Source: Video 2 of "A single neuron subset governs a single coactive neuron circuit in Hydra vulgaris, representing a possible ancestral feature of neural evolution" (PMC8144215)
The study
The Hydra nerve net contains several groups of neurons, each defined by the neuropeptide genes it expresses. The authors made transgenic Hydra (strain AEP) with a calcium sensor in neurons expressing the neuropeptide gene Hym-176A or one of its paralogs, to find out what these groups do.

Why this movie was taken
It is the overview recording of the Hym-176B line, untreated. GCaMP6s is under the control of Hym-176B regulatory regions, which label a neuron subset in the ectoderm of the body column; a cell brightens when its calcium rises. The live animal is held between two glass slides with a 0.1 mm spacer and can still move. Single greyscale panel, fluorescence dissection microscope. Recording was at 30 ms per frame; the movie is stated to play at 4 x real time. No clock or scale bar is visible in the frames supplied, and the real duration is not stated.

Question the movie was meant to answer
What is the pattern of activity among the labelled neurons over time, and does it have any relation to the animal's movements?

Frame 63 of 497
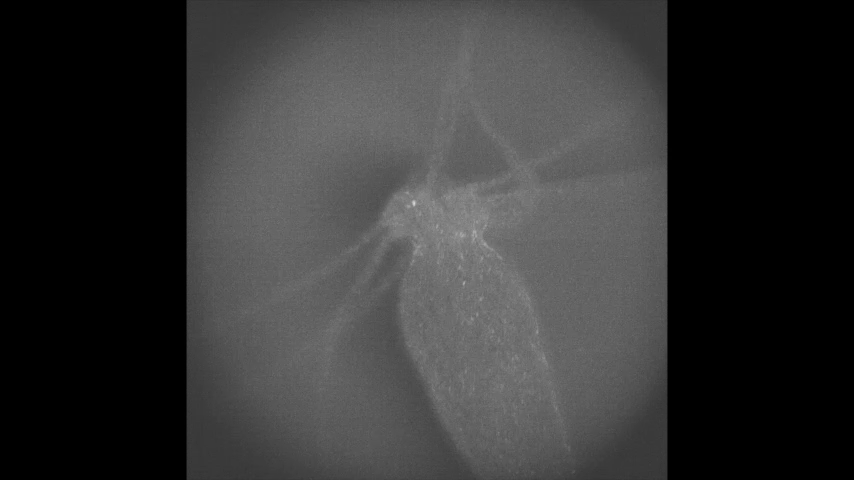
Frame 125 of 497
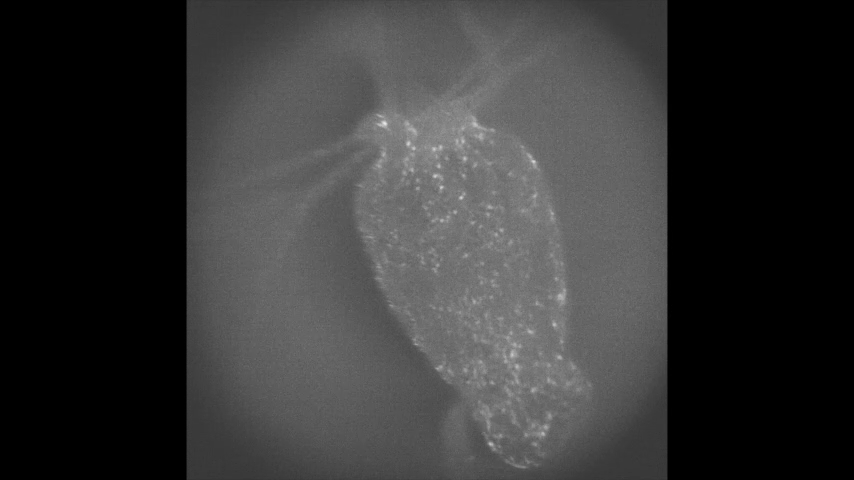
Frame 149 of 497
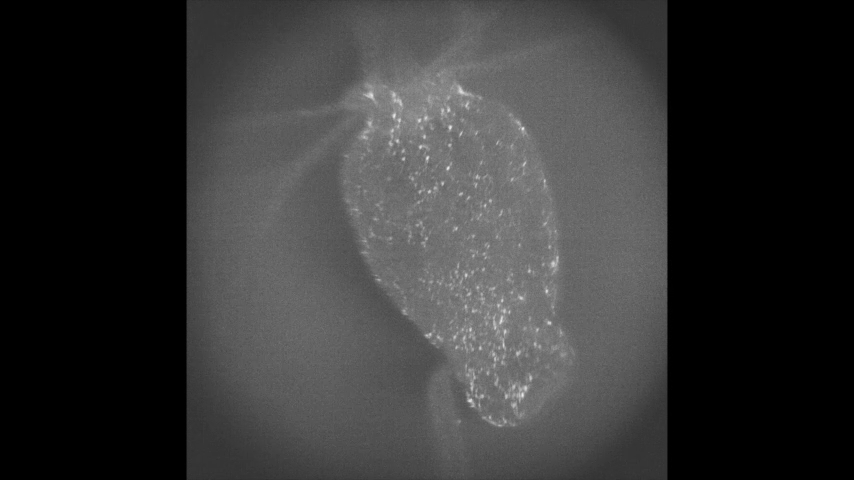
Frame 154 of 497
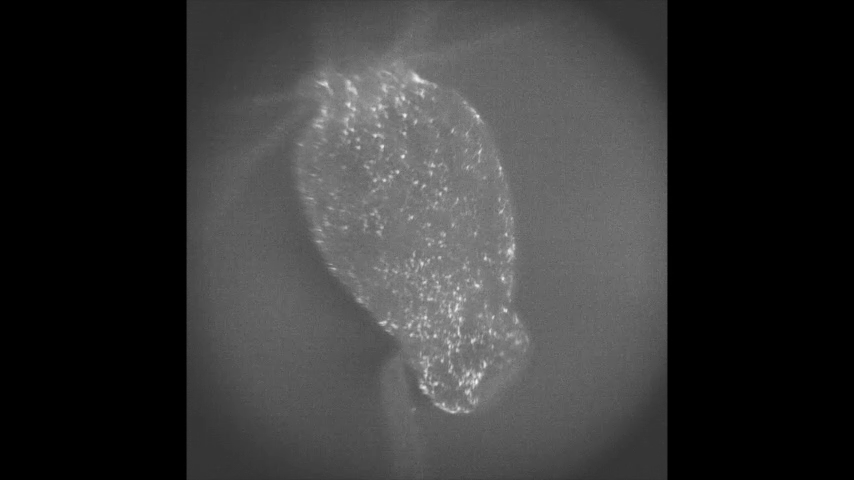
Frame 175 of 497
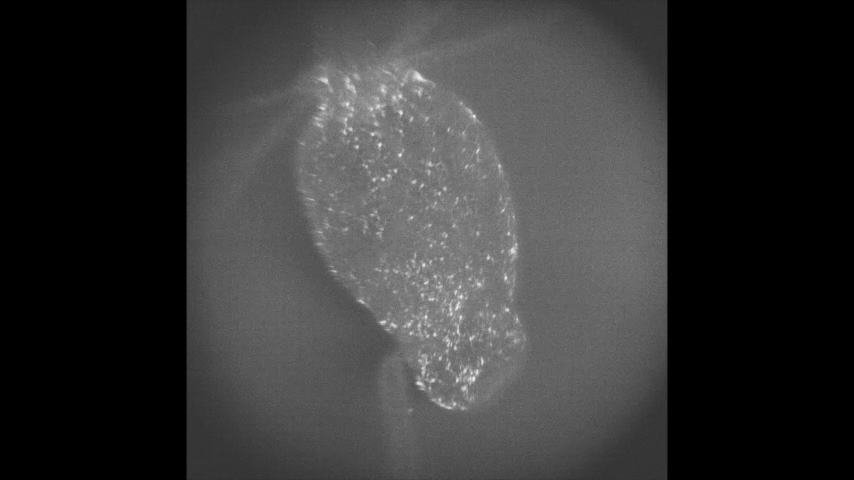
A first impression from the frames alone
Calcium pulses and mechanical response come apart: the first weak-looking pulse accompanies a large contraction, later bright ones almost none. The column shortens strongly after the pulses at 44 and 67. Pulses from 174 on only slow lengthening or pack the upper column by about 1-3%, although the cells are brighter (compare frames 57 and 63 with 305 and 397) and the re-extending column again has room to shorten. Neither firing alone nor pulse rate sets contraction size, because the first pulse was isolated. Inference: muscle may be refractory after a burst, or a second input, such as another neuron subset or the epithelium's own excitation, may take part only at burst onset.

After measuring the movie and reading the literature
First dim nerve pulse, biggest Hydra contraction
In one filmed Hydra, the first and dimmest of 14 flashes of its body-column neurons came with the largest shortening and later, brighter flashes with very little; the source paper's graphs already show a similar pattern in two other animals.

What cannot be settled comes first: why the first pulse goes with the largest contraction is untested here, because neither foot neurons nor muscle calcium were recorded in this movie.

A Hydra contracts in bursts: labelled body neurons flash together and the column shortens. In this movie, one animal and one burst of 14 pulses, the first flash was the dimmest and had the largest shortening. The column lost about 29% in 2.4 s after it, 15% after the second, 5% after the third, under 2% after each of the next three, and nothing net after the five from 173 to 303. The last three gave 2-6% in the upper half only. The first two values are approximate because the cells were dim.

Is a short animal simply unable to shorten further? Partly. But by the last three pulses the column had narrowed to 146-149 px, matching 143 px at the second pulse, and all three shortened it far less. That would favour tired muscle, except that two independent measures, tissue tracking and column width, show the column already shortening at least as fast before the second and third pulses as after them. Much of the shortening credited to the second pulse is the first movement continuing, although a brief recovery in widening suggests the pulse helped to sustain it. Later pulses are not without effect: at nine of the ten from frame 131 on, the upper column turns slightly towards shortening.

The source paper already plots the pattern in two other animals. At burst onset foot neurons fire while body neurons are silent or dim, and body length falls by almost half its range; later, brighter body pulses add little (Fig. 3B,D, Fig. 4A,C). My whole-animal outlines agree for Movie 11 but not for Movie 10, where the third spike brought the largest step. The paper also suggests desensitised muscle for one ineffective foot spike. For Movie 2 it plots lengths for the last four pulses only, rescaled so that their small size is hidden; the supplementary figures show intensities, not lengths.

So the dissociation is real in this animal, and both explanations the reader offered, a second neuron group at onset and muscle desensitisation, are in the paper, which does not itself compare brightness with contraction size. GCaMP brightness is not a measure of drive, which weakens the word 'weak'. What is left as new is a matched-width difference: three late pulses against one early pulse, in one animal, with the early value inflated by movement under way. I found no per-pulse comparison in the other papers' passages.

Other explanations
1. Muscle refractory or desensitised after the burst. For: 3 of 3 width-matched late pulses shorten far less; the authors propose 'epitheliomuscular desensitization' for one ineffective foot spike in Fig. 2G. Against: the early comparison value is contaminated by continuing movement from pulse 44; late pulses still bend the length curve; no muscle signal was recorded. About 0.25.
2. Starting length alone. For: within the burst, shortening falls as the column widens. Against: the matched-width comparison, though width is a proxy and the late column is bent. About 0.1.
3. GCaMP brightness misreports drive (summating indicator, dim crowded cells in the extended column; established knowledge, not tested). It weakens 'weak pulse', not the lengths. About 0.15.
4. Tracking or focus artefact. Two methods agree; early flow is weak (0.53). Below 0.05.

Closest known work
Nearest: PMC8144215, the source (opened, nearly whole): the same pattern is plotted in Fig. 4A,C in two other animals and both explanations are named. Left as new: only the percent shortening per pulse in Movie 2 and the matched-width comparison, in one animal. PMC7452734 (opened, passages): neuron and muscle calcium in contraction bursts, counting pulses, durations and frequencies; names simultaneous imaging as future work. PMC8324302 (opened, passages): contraction pulses and body length after touch; no per-pulse decrement in the passages read. PMC5698334 (abstract only): contraction frequency.

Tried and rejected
Silhouette segmentation of the main movie failed on background glow and tentacles. First width measure caught cells inside the body after 173; replaced by an outer-edge rule. Long flow tracks drifted against the body; replaced by re-seeding. Movie 11 silhouettes are unreliable before about 4 s and when the animal is round. Reading all shortening after 67 as a response to that pulse was rejected by two slope tests. My earlier statement that the other movies agree was too broad: Movie 10 does not show the first step as the largest.

